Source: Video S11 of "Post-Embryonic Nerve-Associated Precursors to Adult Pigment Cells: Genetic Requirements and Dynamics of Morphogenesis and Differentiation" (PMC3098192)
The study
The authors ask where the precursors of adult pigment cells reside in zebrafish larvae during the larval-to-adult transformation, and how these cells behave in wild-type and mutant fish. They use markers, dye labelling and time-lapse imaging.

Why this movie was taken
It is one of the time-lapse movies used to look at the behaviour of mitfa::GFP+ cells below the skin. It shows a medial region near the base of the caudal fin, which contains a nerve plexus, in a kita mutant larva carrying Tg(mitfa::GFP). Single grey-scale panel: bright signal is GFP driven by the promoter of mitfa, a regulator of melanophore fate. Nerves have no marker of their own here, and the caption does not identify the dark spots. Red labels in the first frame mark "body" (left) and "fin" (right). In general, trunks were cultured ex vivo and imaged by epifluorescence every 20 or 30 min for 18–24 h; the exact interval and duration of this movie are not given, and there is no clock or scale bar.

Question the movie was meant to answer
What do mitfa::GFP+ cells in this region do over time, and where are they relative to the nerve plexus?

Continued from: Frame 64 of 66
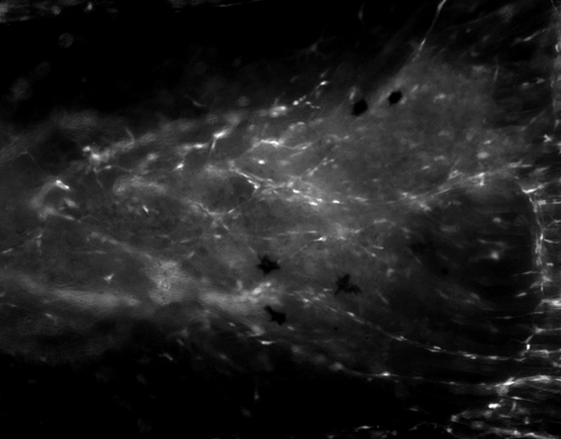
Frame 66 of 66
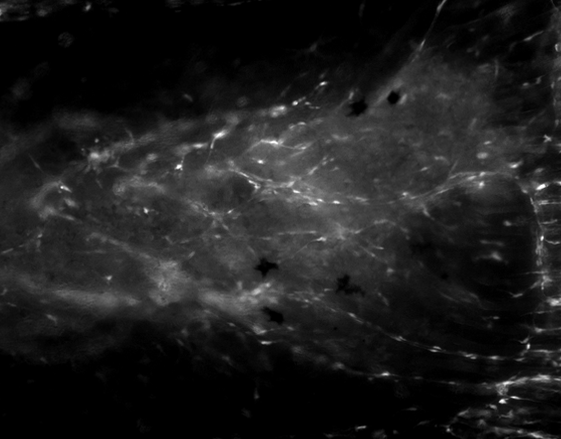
The mitfa::GFP+ cells end the movie still remodelling, and a few still move. In the ventral fin, the compact cell edges further finward and dorsally toward the more ventral file and becomes smaller, continuing its approach to that nerve. At the dorsal corner of the fin-base file, a bright cell loses its bodyward arm and gathers into a compact body on the fin side, repeating the earlier contraction while the file behind it persists. Near the finward end of the central strand, one cell sends a thin process ventrally into the dark part of the fin base as a pronged neighbour flattens into line with the strand.

Among the melanised cells, the bodyward ventral one flattens and then becomes a pointed star, the most ventral shortens its oblique arm, and the dorsal bodyward cell becomes ragged.

Without Kita, then, most cells reshape in place on persistent tracks, but at least one crawled along a nerve-associated file, crossed to a second and left it for open tissue. Association with nerves is therefore not permanent for every cell, even though the nerves carry no marker of their own here.

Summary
Mitfa::GFP marks cells with a melanophore-lineage promoter active, possibly including uncommitted progenitors. In this kita mutant, many lie in files running from body to fin. The central strand and ventral files keep their layout throughout (frames 8–66), while individual cells extend, retract, flatten and gather, probably through local actomyosin and adhesion changes. Reversible spreading is clearest at the finward end of the central strand (frames 16–26). One cell crawls back and forth along the dorsal of the two ventral files (frames 8–30), crosses to the more ventral file (31–35), stays beside it, then migrates away ventrally and bodyward (about 47–56). A dorsal fin cell makes a round trip along a line (frames 16–34). A few cells fragment and disappear (frames 25–29, 39–44 and 44–45).

Dark cells, probably melanophores, also remodel. The dorsal one resolves into two bodies at frames 28–31, which become nearly equal in size by frame 42 and stay apart, probably a division. The bodyward ventral one moves dorsally by about one and a half of its widths by frame 39. Its finward neighbour moves dorsally and bodyward, and the most ventral moves bodyward. There is no clock; about 59 steps after the held opening would span about 20 h at 20-min intervals or 30 h at 30-min, and the shorter value fits the stated 18–24 h.

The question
Mitfa::GFP+ cells mostly remodel in place along stable strands and files, but some use them as tracks and some leave. The clearest case shuttles along one file, moves to a second and disperses from it (frames 8–56); another lifts off a file and rejoins it (frames 54–59), and a third moves from the ventral fin toward a file (frames 57–66).

No nerve marker is present, so position relative to the plexus rests on the branching, converging layout and on the authors' identification, in the caption of the enlarged version of this movie, of these files as peripheral nerves. Other files could follow vessels or fin rays. Many GFP+ cells lie between strands, but where they came from was not seen. Without a wild-type comparison, nothing can be attributed to loss of Kita.

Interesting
1. One cell uses a nerve-associated file as a path, then leaves it for open tissue (frames 8–56), so nerve association can be temporary, as expected of precursors dispersing to the skin. Confidence is high for the movement, moderate for the nerve, because no axon label is present. Test: image an axon reporter with mitfa::GFP, follow cells that leave, and score whether they reach the skin and make pigment.

2. The dorsal dark cell opens pale gaps and splits into two bodies that round up and separate (frames 28–31), as dividing melanophores do in another kita mutant tail from this study. Confidence is moderate to high, because no nucleus is visible. About five dark bodies early become about seven late, but only this split is seen; focus or arrival may explain the rest. Test: a nuclear label in melanophores with confocal time-lapse.

3. A very bright ventral fin cell beads and is cleared within about four steps (frames 39–44), a smaller one breaks up at frames 25–29, and a ventral-body cell loses most of its signal in one step (44–45). Fragmentation and rapid clearance mark death of such cells in other work (PMC3420941). Confidence is moderate to high for the bright cell and lower for the others. A further beaded cell (frame 44) is doubtful, because a living cell occupies its place by frame 59. Test: a live caspase reporter with a macrophage label, comparing death rates in mutants and wild type.

